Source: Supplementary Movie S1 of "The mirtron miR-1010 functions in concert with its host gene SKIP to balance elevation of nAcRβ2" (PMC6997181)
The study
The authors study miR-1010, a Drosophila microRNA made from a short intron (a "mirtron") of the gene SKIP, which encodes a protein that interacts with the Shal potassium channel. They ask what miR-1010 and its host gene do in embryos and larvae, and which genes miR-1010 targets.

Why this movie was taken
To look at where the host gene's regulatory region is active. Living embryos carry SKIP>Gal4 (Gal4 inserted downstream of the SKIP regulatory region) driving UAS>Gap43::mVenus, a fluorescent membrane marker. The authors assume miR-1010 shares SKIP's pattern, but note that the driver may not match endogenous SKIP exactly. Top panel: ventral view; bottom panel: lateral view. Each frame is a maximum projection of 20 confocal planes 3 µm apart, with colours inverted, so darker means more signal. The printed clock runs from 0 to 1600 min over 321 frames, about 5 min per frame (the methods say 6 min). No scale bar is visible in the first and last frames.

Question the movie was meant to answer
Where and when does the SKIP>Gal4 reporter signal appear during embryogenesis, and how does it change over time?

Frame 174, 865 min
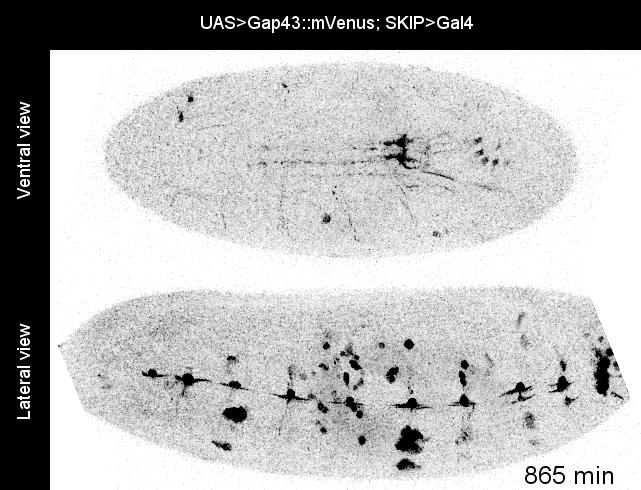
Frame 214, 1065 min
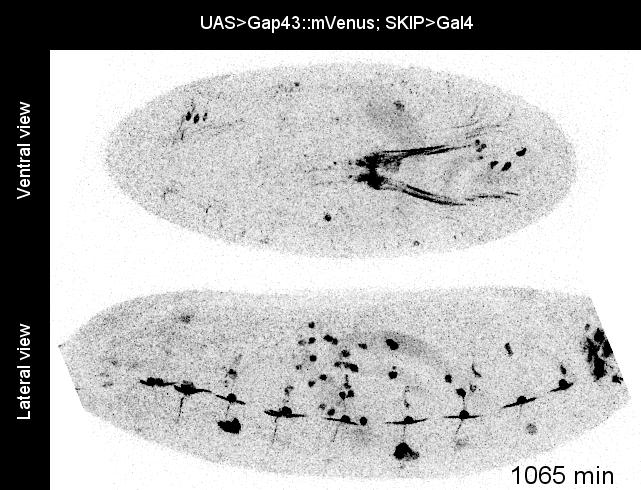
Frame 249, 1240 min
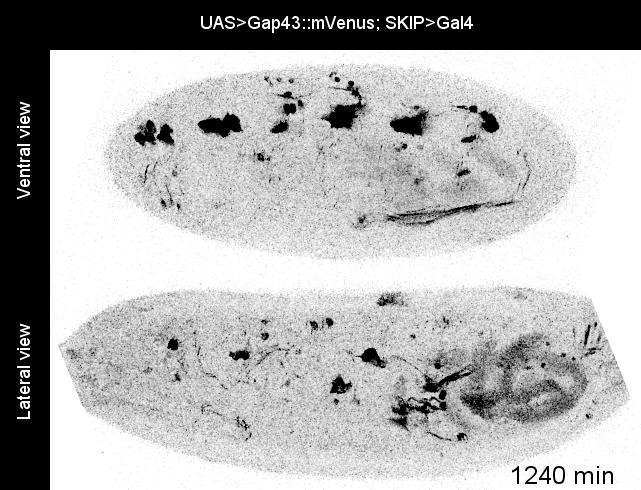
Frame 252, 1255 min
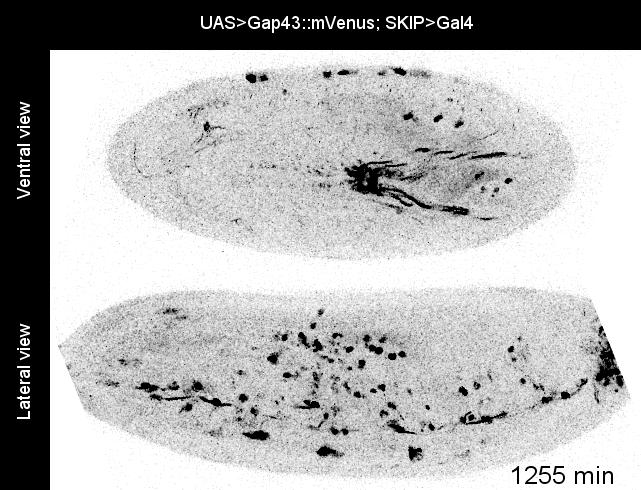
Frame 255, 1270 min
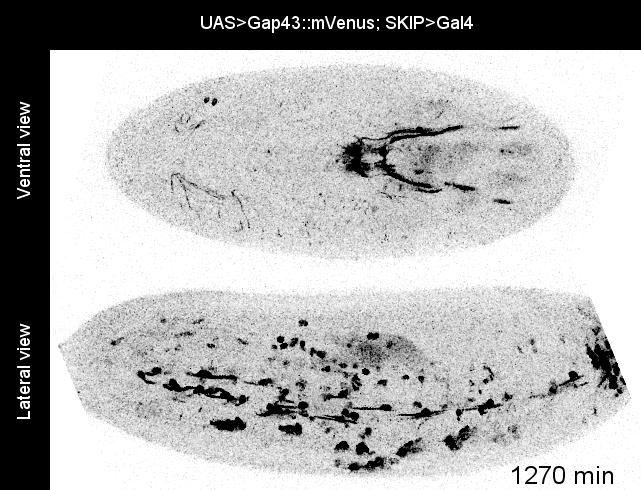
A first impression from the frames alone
The driver picks out about one bipolar, stretch-receptor-like neuron per segment from a much larger sensory array. Seen: about nine evenly spaced cells, each with two arms along the body axis that nearly reach the neighbour's, and in most segments a long ventral process at 1230 min. The same row appears on the opposite flank. Established: each abdominal hemisegment has dozens of sensory neurons; dorsal bipolar dendrite neurons have this form and sense stretch (PMC4506125). SKIP protein interacts with Shal, an A-type potassium channel. Inference: the SKIP region may be selective for proprioceptor-like neurons, whose firing could be tuned by SKIP and Shal, with miR-1010 acting in the same cells. The authors' legend stresses the CNS, exiting axons and neuromuscular junctions, so this peripheral identity may have been overlooked.

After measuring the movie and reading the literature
Segmental "neuromuscular junctions" are probably stretch-sensing neurons
In the one fly embryo filmed from the side, a row of nine two-armed cells that the paper labels neuromuscular junctions looks like the dbd stretch-receptor neuron, and what appears to be the same driver line was already published as a dbd driver.

A fly larva feels the stretch of its body wall partly through neurons such as dbd, thought to be a stretch receptor. It sits once per thoraco-abdominal segment with two long dendrites along the body axis and an axon to the nerve cord. The first reader proposed that a row of two-armed cells in this movie is of that kind. I think that is probably right, but the driver's link to dbd is not new.

What the claim needs, a neuronal or dbd marker, does not exist in this one-channel movie. Identity therefore rests on shape and on the driver's published use.

The row is real, on one flank of one embryo. Nine of nine bodies have lengthwise arms and eight of nine a ventral process, seen by eye at 1225 min; the most anterior cell has none visible. Dark signal fills 65-72% of the line through the bodies against 9-14% of a parallel line just ventral. My automated score for the ventral processes failed its control. Six of nine cells are seen as compact bodies before long arms; three cannot be followed early. In three measured cells the arms lengthen later. Dim early processes could be missed, but a motor terminal would not be expected to begin as a separate cell body.

Two parts of the observation need trimming. A matching row on the other flank is not shown: doubled rows occur when the embryo twitches during a slow z-stack, and in frame 193 other structures double too, although my offset test was not decisive. Nor is the driver exclusive: of 23 dark objects in frame 247 about nine are the row, and CNS cells are labelled too.

The paper shows this row in Fig. 2A but labels it neuromuscular junctions, as does the movie legend. That looks like a misidentification. Its sensory-neuron experiment used ppk-Gal4, which mainly targets class IV neurons, so these cells were probably not tested (inference).

The strongest evidence is the driver's name. Methods give PBac{IT.GAL4}SKIP[0165-G4]. An earlier eLife paper uses '165(dbd)-Gal4' from Gohl et al. 2011 to label dbd. That these are one line is inferred, since no stock number is printed there.

Whether endogenous SKIP and miR-1010 act in dbd is untested. dbd neurons have an A-type current, and blocking Kv4 in multidendritic neurons slows crawling, so a role is plausible. What remains is a likely correction of cell identity, using an already published tool.

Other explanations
1. Neuromuscular junctions (the authors' label): about 4%. For: Fig. 2A legend. Against: 6 of 9 are seen as separate bodies before long arms or a ventral process; a single soma-like body with two opposed arms per segment is not a motor-terminal pattern. Not excluded by a marker.
2. lbd or another bipolar-dendrite neuron, for some or all cells: about 4%. For: FlyPNS lists both lbd and dbd. Against: the long ventral process in 8 of 9, dorsolateral position, and the published 165 line marks dbd.
3. Peripheral glia, tracheal or muscle-attachment cells: about 2%. For: no neuronal marker. Against: round body, opposed arms and one long thin process.
4. dbd cells correctly identified, but the trap does not report endogenous SKIP: about 40%, separate from the identity question. For: enhancer-Gal4 lines can be ectopic and variable (PMC5383858); large blobs appear in only some segments. Against: the insertion lies within SKIP and all nine positions are labelled.
5. Motion artefact: ruled out for the row itself, which is stable in many quiet frames. Likely for the apparent second row.

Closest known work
Nearest: PMC6499537 (opened passages; eLife 2019, before the source paper): 165(dbd)-Gal4 of Gohl et al. 2011 used as a dbd driver in larvae, with ventral off-target cells. Same: almost certainly the same line and cells. Differs: larvae rather than live embryos; no SKIP or stock 62679 found by keyword. What is left as new: only that Fig. 2A's NMJ label looks wrong, and the embryonic time course of this line.
PMC4506125 (opened passages): dbd anatomy and stretch responses; images dbd with a 109-80 Gal4 line. Nothing on SKIP or Shal found.
PMC2893198 (opened passages): first-instar dbd neurons carry a 4-AP-sensitive inactivating A-type current; gene not tied to Shal or SKIP in passages read.
PMC3022017 (opened passages): dominant-negative Kv4 in multidendritic neurons (109(80)-Gal4) slows crawling; not dbd-specific, no SKIP expression found.
PMC3275534 (opened passages): dbd is a conserved stretch receptor, labelled with C161-GAL4.
PMC552318 (opened passages): PNS nomenclature. PMC6624193 (opened passages): proprioceptor dynamics, no 0165 line found. PMC5383858 (opened passages): ectopic enhancer-Gal4 activity.
PMC11728854 (abstract only): Shal in auditory neurons. Gohl et al. 2011 not available in the open corpus.

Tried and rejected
Measurements that failed or went against the reading: path score for ventral processes did not beat its control columns; autocorrelation for doubled rows peaked at the minimum allowed offset, uninformative; cross-correlation with quiet frames gave several weak peaks in 255 and 259, not decisive; elongated-object detection found none of the row in frame 129 and missed some cells in each frame; ventral-strip brightness was confounded by a large blob in one cell. One of nine cells shows no ventral process, and three of nine have unreadable early history. All ten literature searches were used without finding Gohl et al. 2011, so line identity rests on naming.

